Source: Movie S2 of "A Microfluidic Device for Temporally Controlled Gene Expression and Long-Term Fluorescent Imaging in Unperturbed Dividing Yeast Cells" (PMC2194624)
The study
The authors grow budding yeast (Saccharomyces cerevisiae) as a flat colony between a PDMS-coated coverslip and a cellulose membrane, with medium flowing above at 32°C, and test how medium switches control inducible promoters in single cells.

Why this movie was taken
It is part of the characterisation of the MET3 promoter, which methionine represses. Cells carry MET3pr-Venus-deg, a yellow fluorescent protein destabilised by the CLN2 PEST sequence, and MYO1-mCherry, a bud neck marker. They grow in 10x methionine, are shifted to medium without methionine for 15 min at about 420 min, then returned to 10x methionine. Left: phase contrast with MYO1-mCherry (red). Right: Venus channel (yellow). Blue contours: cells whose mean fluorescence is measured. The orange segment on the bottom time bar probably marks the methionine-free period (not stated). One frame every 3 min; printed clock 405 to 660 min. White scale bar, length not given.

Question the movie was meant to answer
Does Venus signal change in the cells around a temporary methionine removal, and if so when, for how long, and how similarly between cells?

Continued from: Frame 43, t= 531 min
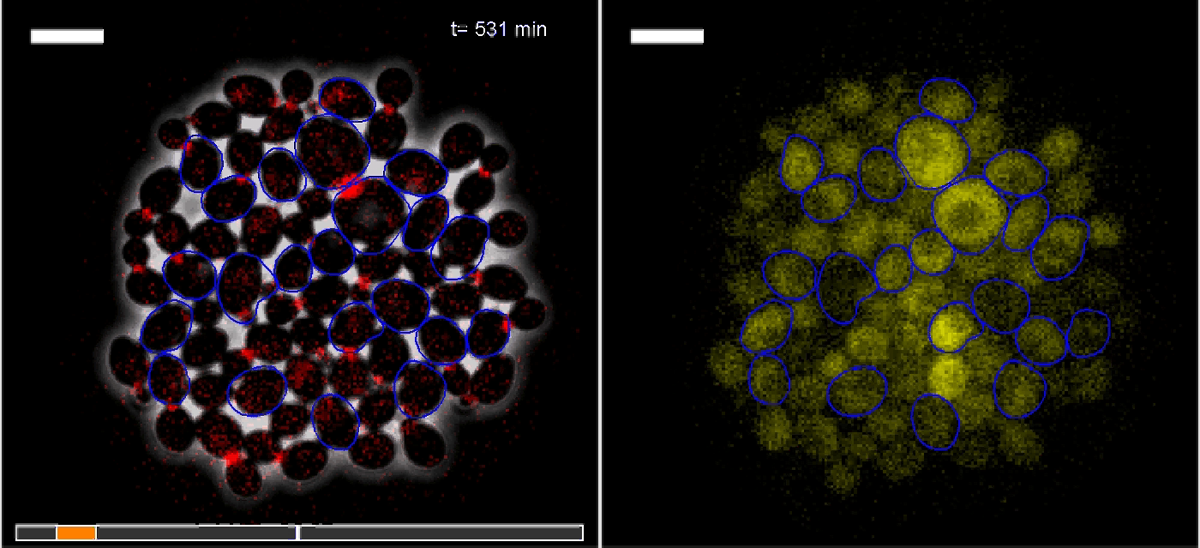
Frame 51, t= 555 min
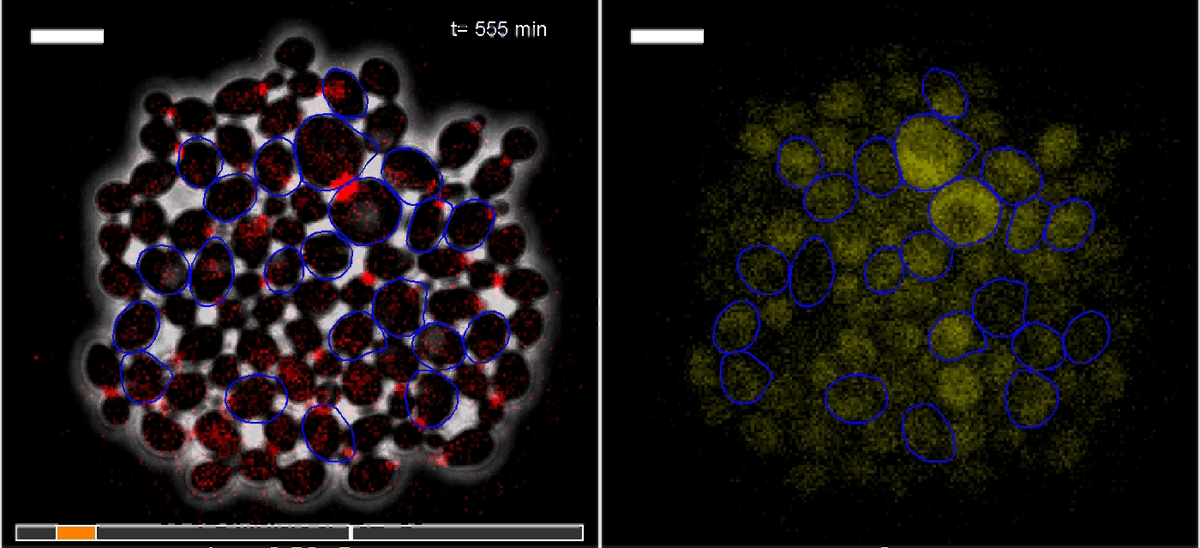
The colony is clearing its Venus pulse, with MET3 most likely held off by methionine. The typical responder loses about 40% of its Venus over these 24 min, while Myo1 at the large cells' junction stays strong, so this looks like loss of the reporter rather than general dimming. The central cell and its bright lower neighbour fade markedly and together, as expected if PEST-driven destruction and dilution now work with little new synthesis. Most ordinary responders still read two to three times the weak ones.

The two large upper cells lose only about a quarter to a third, so they now clearly hold the most Venus. Their junction has shown Myo1 in every frame since 405 min, 150 min, without visible separation. The pair nevertheless keeps enlarging, so reduced dilution can explain only part of the difference; slower turnover or greater thickness is also possible.

Elsewhere the colony keeps dividing and spreading. The Myo1 between the central cell and its lower neighbour disappears between 540 and 543 min, consistent with cytokinesis of a mother and daughter that had shared their Venus. A lower-edge pair loses neck Myo1 between 534 and 540 min, and two left-edge necks lose it by 555 min. A left-edge bud enlarges with Myo1 still at its neck.

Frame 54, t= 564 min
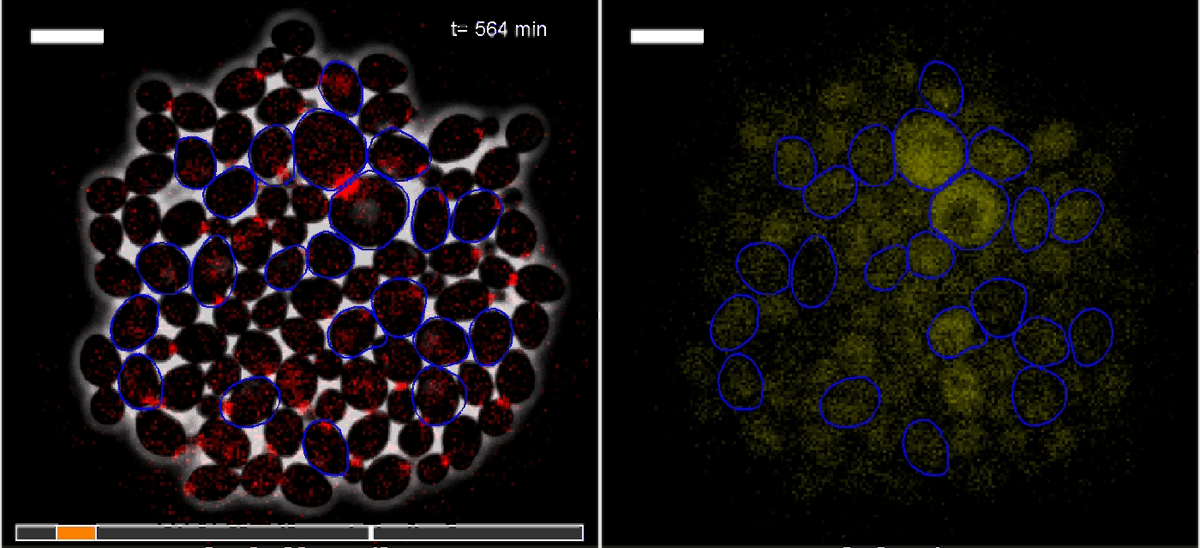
The colony is nearing the end of its Venus pulse, with nothing to suggest that MET3 has reopened. Venus drops by about a quarter in the typical cell between 558 and 564 min while phase focus stays steady, so much of this is probably real clearance, although single-frame noise is of similar size. The central cell and its bright lower neighbour stay above most others; ordinary responders are faint to the eye but still read about twice the weak ones.

The two large upper cells fade as well but still hold the most. The lower one's dim centre inside a Venus-bearing rim is now clearer, supporting a large vacuole that excludes the reporter. Their junction keeps strong Myo1, so they still show no sign of finishing cytokinesis.

Smaller cells keep cycling. A neck among unoutlined cells below that pair narrows its Myo1 signal and loses it by 564 min, consistent with ring contraction. A lower-left outlined cell instead gathers Myo1 at its outer end, probably marking a new bud site, though no bud is visible yet.

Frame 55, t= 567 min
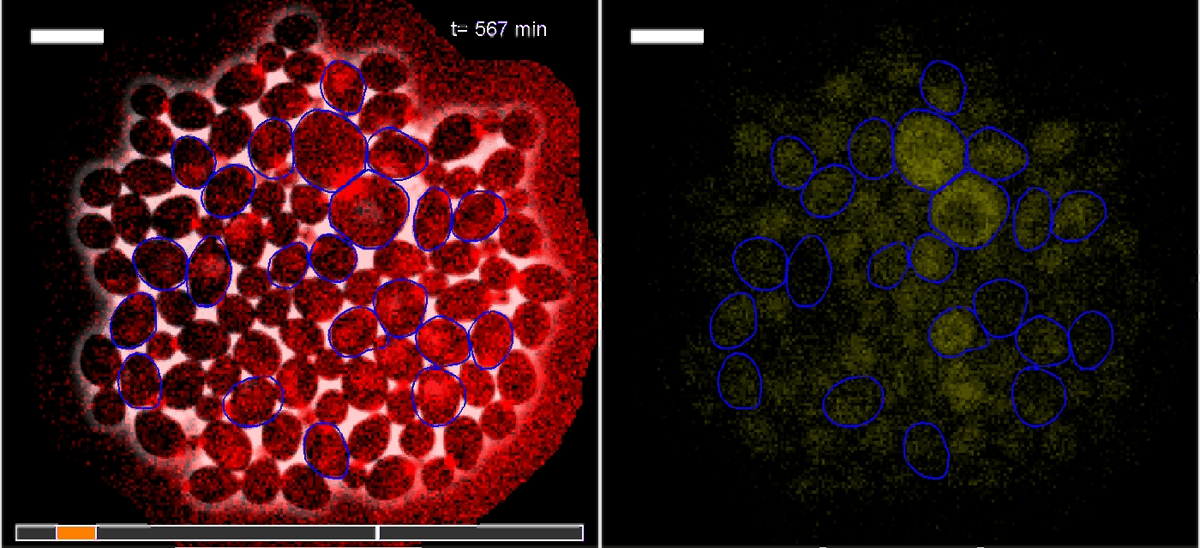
The colony shows no sign of a new MET3 response: it is still carrying the tail of its Venus pulse, with little change over these 3 min. The two large upper cells hold the most reporter, the central cell and its lower neighbour keep a faint excess, and the weak responders stay near background. With the promoter probably still shut, PEST-driven destruction and growth dilution would remove too little in one interval to see at this low signal.

The sudden Myo1-mCherry rise is not new myosin. It floods cells and cell-free medium alike on one side of the colony, whereas Myo1 made by cells should stay inside them and gather at necks. Unlike at 528 min, Venus does not rise with it, so this background disturbance leaves the reporter reading largely intact.

Myo1 remains detectable at the large cells' junction, but most right-side necks are masked. The possible lower-left bud site cannot be confirmed, and no division can be called.

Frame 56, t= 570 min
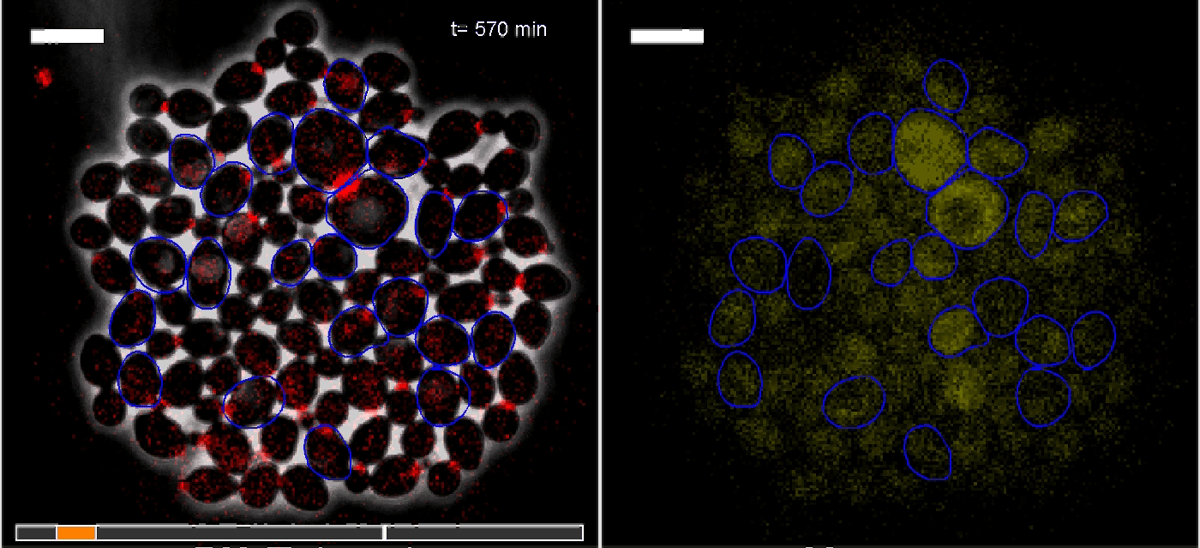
The colony is still carrying a faint Venus tail with MET3 apparently shut. The slightly stronger, crisper Venus in the two large upper cells comes as phase focus sharpens, so it is not evidence of renewed synthesis. The lower large cell's dim centre inside a Venus-bearing rim reappears clearly, fitting a vacuole that excludes the reporter. The central cell and its lower neighbour keep a small excess, and most others remain near background.

Myo1-mCherry is again confined mainly to necks and cell margins as the background flood vanishes, confirming that myosin itself had not surged. Several right-side cells carry Myo1 beside small buds, while others hold it between larger partners, so neighbours occupy different cell-cycle stages well after the pulse. These necks were masked at 567 min, so their assembly cannot be dated to this interval. The large cells' junction keeps its strong Myo1 band, still without sign of cytokinesis. The central cell has a marginal Myo1 spot, possibly a new bud site, but no clear bud.

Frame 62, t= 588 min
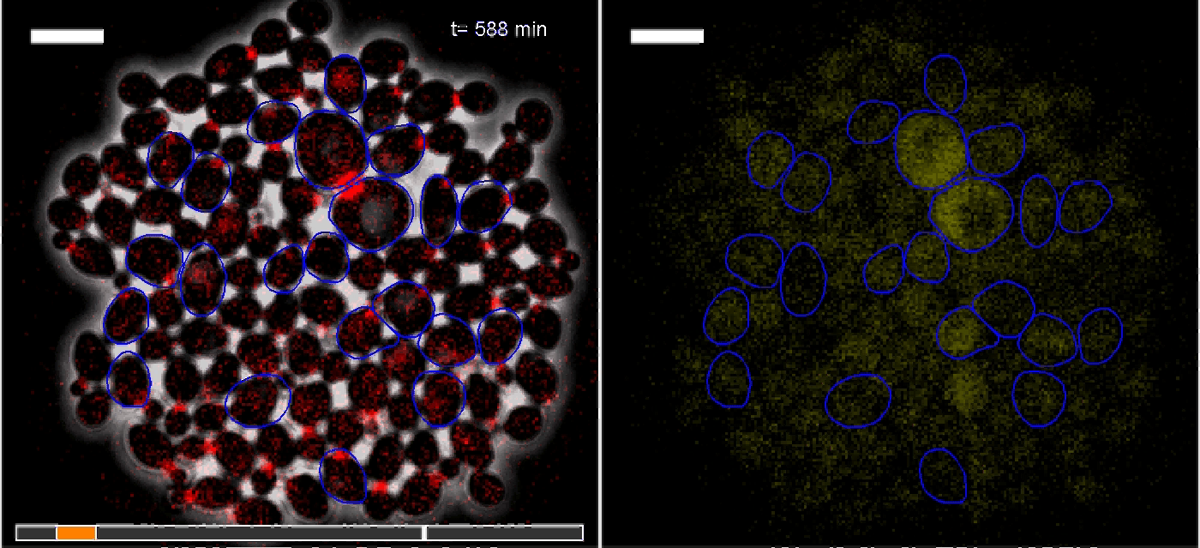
The colony is in the tail of its reporter pulse: Venus keeps fading, with no sign of renewed MET3 expression. The central cell and its lower neighbour lose much of their remaining excess, yet the typical responder still reads about three times its pre-pulse level and above the weak ones. A 15 min methionine gap has therefore left measurable Venus for well over two hours from onset, with half of the peak gone by about 531 min in the typical cell. That persistence probably reflects protein maturation and turnover more than promoter activity.

The two large upper cells also dim gradually but still lag behind. Their junction has kept Myo1 for about 180 min, since the first frame, without separating. Each has meanwhile grown by more than two-thirds in outlined area, so growth dilution has not stopped; slower Venus turnover or greater cell thickness must be considered beside delayed division.

Around them, proliferation pushes neighbours outward. A small bud on the upper-right edge enlarges to nearly mother size with Myo1 still at its neck, and the outlined cell left of the large pair enlarges a bud below a Myo1 spot. The central cell's marginal Myo1 persists, still without a clear bud.

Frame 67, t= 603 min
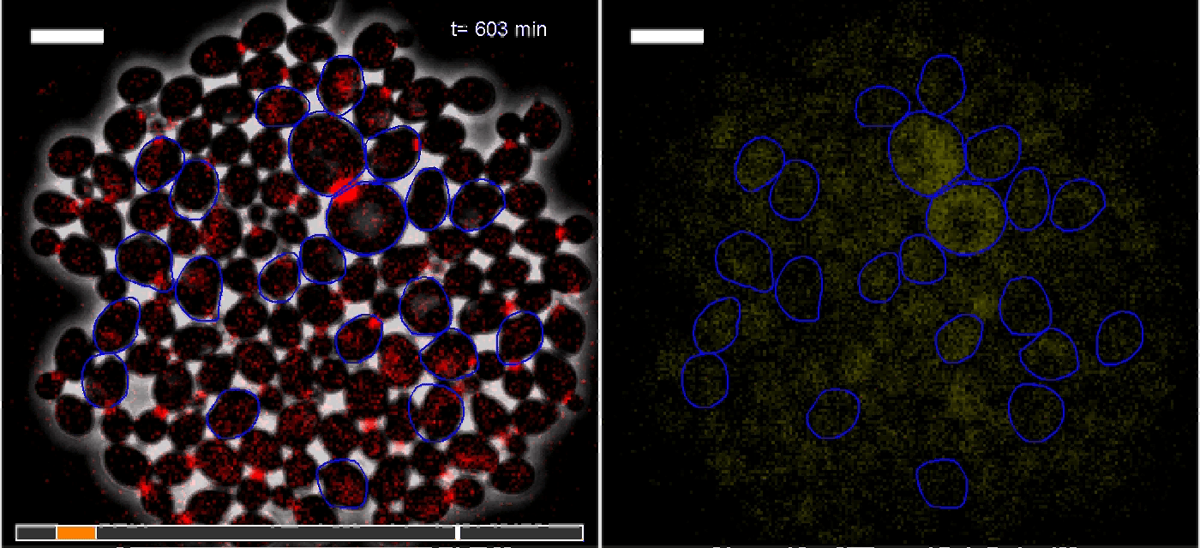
The colony has nearly finished clearing Venus, and MET3 shows no sign of reopening. The central cell and its bright lower neighbour lose most of their remaining excess by 600–603 min and come close to ordinary cells, as expected if the residual pool is degraded and diluted without replacement. Only the two large upper cells remain clearly above the rest. They fade gradually too, so their long tail is probably slow clearance rather than continued expression. In the lower one, Venus persists mainly as a rim around the probable vacuole.

That pair keeps strong junctional Myo1 and stays together, now almost 200 min after the first frame, which strengthens the case for a delayed division, though not its cause.

Surrounding cells keep spreading, and the central cell's upper-right neighbour moves away. This exposes a small cell body resting on the central cell's persistent Myo1 spot, hidden in the notch until about 591 min and larger by 603 min. It is most likely the central cell's bud, so this strong responder has started a new cycle while finishing its Venus clearance.

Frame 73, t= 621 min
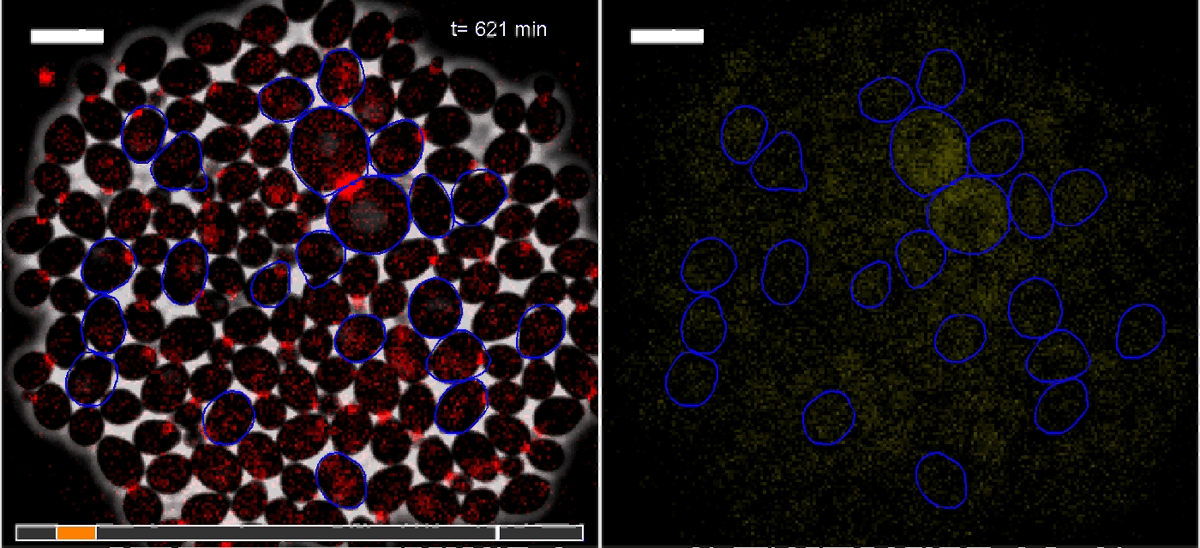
The colony is back close to its pre-pulse reporter level almost everywhere, so MET3 is probably still held off by methionine. Faint Venus differences between ordinary cells have now largely sunk into the noise. Only the two large upper cells stay above it, and they dim a little further, as expected of old protein being cleared without replacement. The lower one's dim centre blurs by 621 min; at this weak signal, that need not mean its vacuole changed. The pair's junction keeps strong Myo1 and the cells remain joined, so their apparent division delay continues.

The smaller cells keep proliferating and push the left margin outward. The central cell's bud grows to near its mother's size, and the Myo1 between them shrinks by 615 min and is gone by 618 min, consistent with cytokinesis. The left interior weak responder gathers Myo1 at its inward-facing lower end, where a small bud becomes distinct by about 612–615 min. Its outlined neighbour toward the edge keeps Myo1 on its inner side, beside a small cell that is probably its bud. Strong and weak responders therefore both cycle on after clearing the reporter, while the large pair does not.

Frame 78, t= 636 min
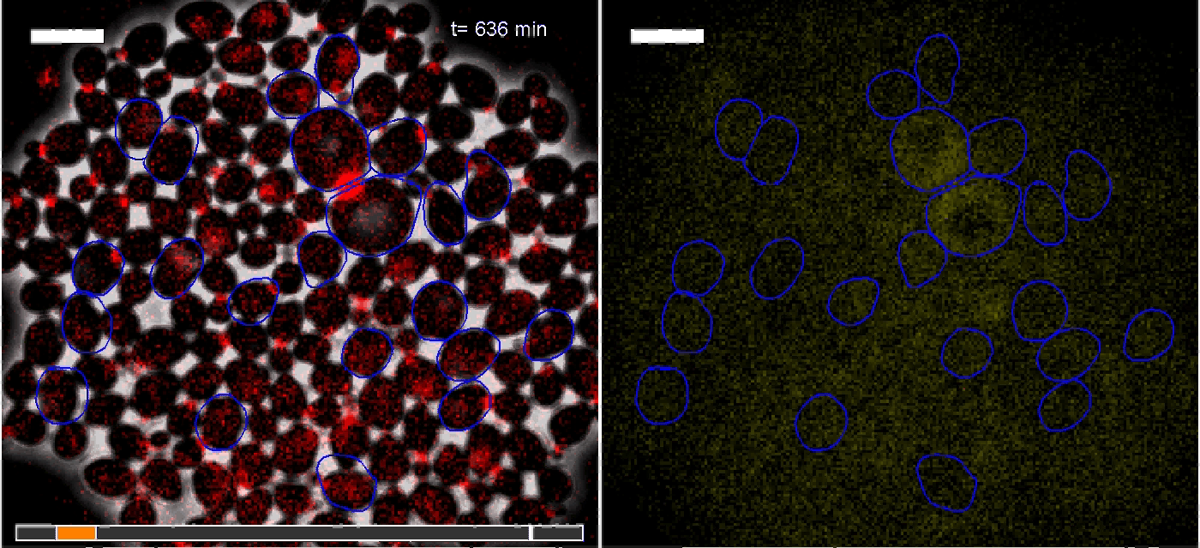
The colony gives no sign of a second MET3 response and remains close to its pre-pulse reporter level. Venus appears to rise at 627 and again at 636 min, but the rise includes cell-free medium and vanishes between the two, so it is background rather than new synthesis. The two large upper cells still stand above ordinary cells, and their excess shrinks only slightly. The lower one's dark centre inside a Venus-bearing rim is clear again, so its blurring at 621 min was probably weak signal or focus, and its vacuole persists.

That pair also keeps strong junctional Myo1, now about 230 min after the first frame, without visible separation. In this study's movie of ordinary growth, neck rings last roughly 60–70 min, so the pair's delay is far outside the usual cycle and has outlasted the response in ordinary cells.

The smaller cells keep crowding and shifting: an outlined left-margin cell is carried outward and gaps open behind it. Its outlined neighbours nearby retain Myo1 at their necks, so those cycles are still before cytokinesis. Several outlines now include medium, which could bias their measured Venus.

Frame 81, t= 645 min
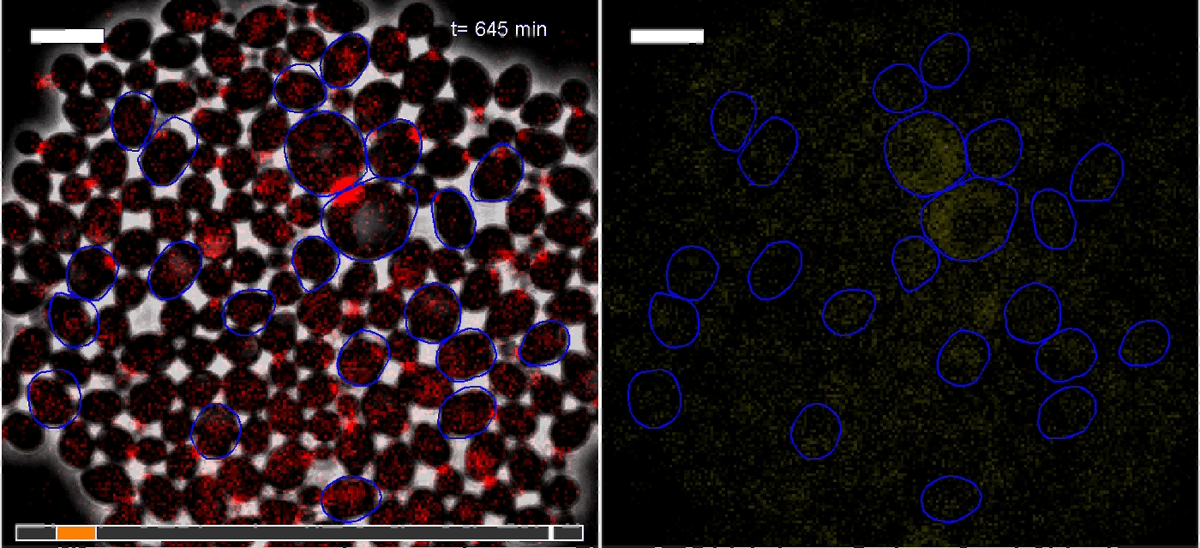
The colony stays at its pre-pulse reporter level, with MET3 probably still repressed by methionine. Venus background drops by 639 min, in cell-free medium as well as cells, and stays low, confirming that the 636 min rise was not new synthesis. The two large upper cells still stand slightly above the rest; compared with ordinary cells in the same frames, which share the background, their excess keeps shrinking slowly.

Their junction keeps its strong Myo1 band, now about 240 min after the first frame, whereas an ordinary division cycle in healthy yeast often takes about 90 min, so this is probably a genuine delay. Myo1 rings normally contract after mitotic exit, under control of the mitotic exit network (PMC6193047), so a block before that step could explain the persistence; failed ring contraction is an alternative, and the movie cannot separate them.

Elsewhere, growth keeps rearranging the colony: the outlined cells right of the lower large cell move outward, opening a gap beside it. Several smaller necks retain Myo1, and no cytokinesis is clear.

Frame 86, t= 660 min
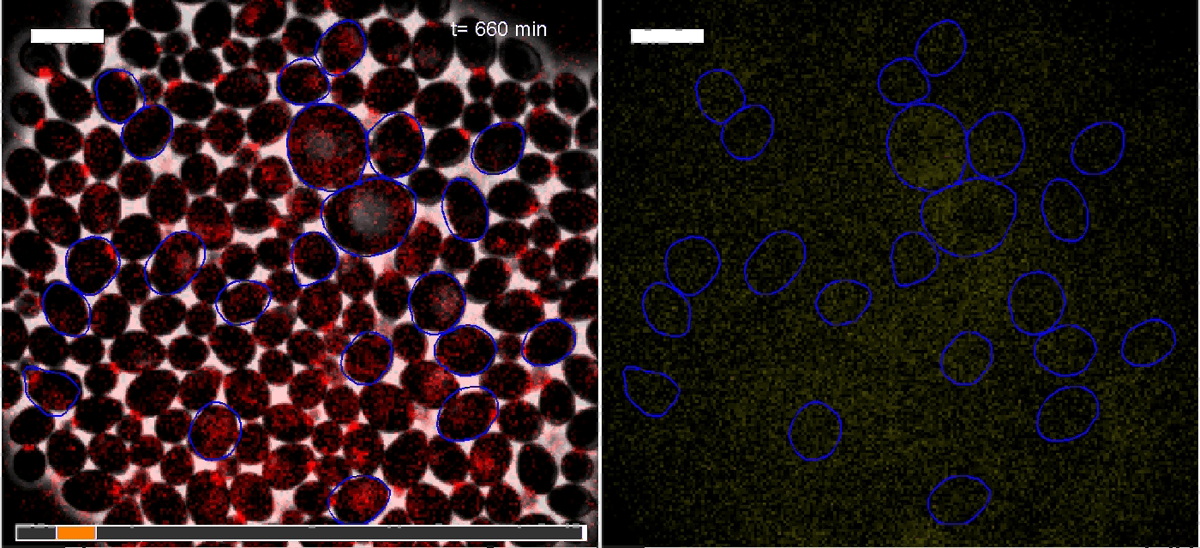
The two large cells finally dismantle the Myo1 ring between them, which has been present in every frame since 405 min, at least 246 min. The band thins somewhat by 648 min, is still substantial at 651 min and is gone by 654 min. Other necks keep Myo1 in the later frames, so neither focus nor the raised background explains the loss. Disappearance within a few minutes fits ring contraction and cytokinesis after a delayed mitotic exit, although ring disassembly without division is possible. The pair was therefore delayed rather than permanently blocked, and failed ring contraction is now less likely. Both cells grew about 1.5-fold in diameter while they waited. They still touch, as daughters often do until their septum is digested.

MET3 shows no second response. Venus rises from 657 min in cell-free medium too, so this is background; the large pair stays only slightly above it. The pulse thus gave one transient response, fairly synchronous in onset but variable in amplitude and persistence, while the smaller cells kept proliferating.

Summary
Yeast assimilate sulfate only when sulfur amino acids run low. Other work shows that methionine restrains the activator Met4 through SCF-Met30 (PMC2526995), keeping MET3 off. At 405 min the colony's Venus is near background, and it stays there through most of the gap beginning at about 420 min. Internal sulfur pools probably have to fall before MET3 is transcribed, and Venus must then be made and mature.

Venus edges up in about half the outlined cells at 441 min and in all by 444 min, rises until about 462–465 min, then plateaus. With methionine back, re-repression stops new synthesis, but existing mRNA and maturing protein probably prolong the output. From about 498 min, PEST-driven destruction and growth dilution win; the typical cell is at half its peak by about 531 min, still about three times its pre-pulse level at 588 min, and near background by roughly 603–621 min. Two large cells keep a faint excess longer.

Small cells bud and lose neck Myo1 throughout, including around the start of the gap itself, consistent with continued division. The large pair loses its ring only at about 651–654 min.

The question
Yes, Venus changes, and the movie answers clearly that the response is single and transient. Timing, duration and uniformity are answered partly. Comparing 405, 453, 483, 531 and 615 min shows off, rise, plateau, decline and near-background: onset about 20–25 min after the stated switch (18–21 min if the time-bar segment, 423–441 min, marks the gap), a plateau from about 465 to 489 min, and measurable signal for roughly two and a half to three hours. Apparent decay halves the signal in about 30 min in ordinary cells and about 50 min in the large pair. Onset is similar between cells, but amplitude and persistence are not: peak signal differs at least fourfold across the 22 outlined cells, in a continuous spread.

Promoter shut-off cannot be timed from this protein, the brightest cells saturate, and uniform background shifts (486, 528, 627, 636 min) blur small changes and limit the decay times. Without a no-pulse control, the link to methionine rests on timing.

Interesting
1. The large pair divides extremely late. Myo1 lies at their junction in every frame from 405 to 651 min, at least 246 min, whereas neck rings in this study's ordinary-growth movie last about 60–70 min. Both cells grow about 1.5-fold in diameter meanwhile, so their Venus is still being diluted and its slower loss is not explained by halted growth. This could be a mitotic checkpoint delay, perhaps with abnormal ploidy; the delay is clear, its cause a guess. Nuclear, spindle and septin markers would test this.

2. Weak responders keep cycling, and the edge mother's daughter is also dim. The edge mother stands above the light around her, but the two interior weak cells only match the gaps beside them, so they may have made almost no Venus. Sulfur reserves, Met4 activity, reporter loss or faster Venus turnover could explain this. I am confident of the variation, not of its inheritance. Repeated pulses with lineage tracking and a second MET reporter would separate these, alongside a constitutive Venus-deg control.

3. Neither budding nor cytokinesis shows an obvious pause during the methionine gap. Stored sulfur metabolites may buffer growth while MET genes are induced. This is moderately likely, since few cells were followed. Longer gaps, with and without a working sulfate pathway, would test it.

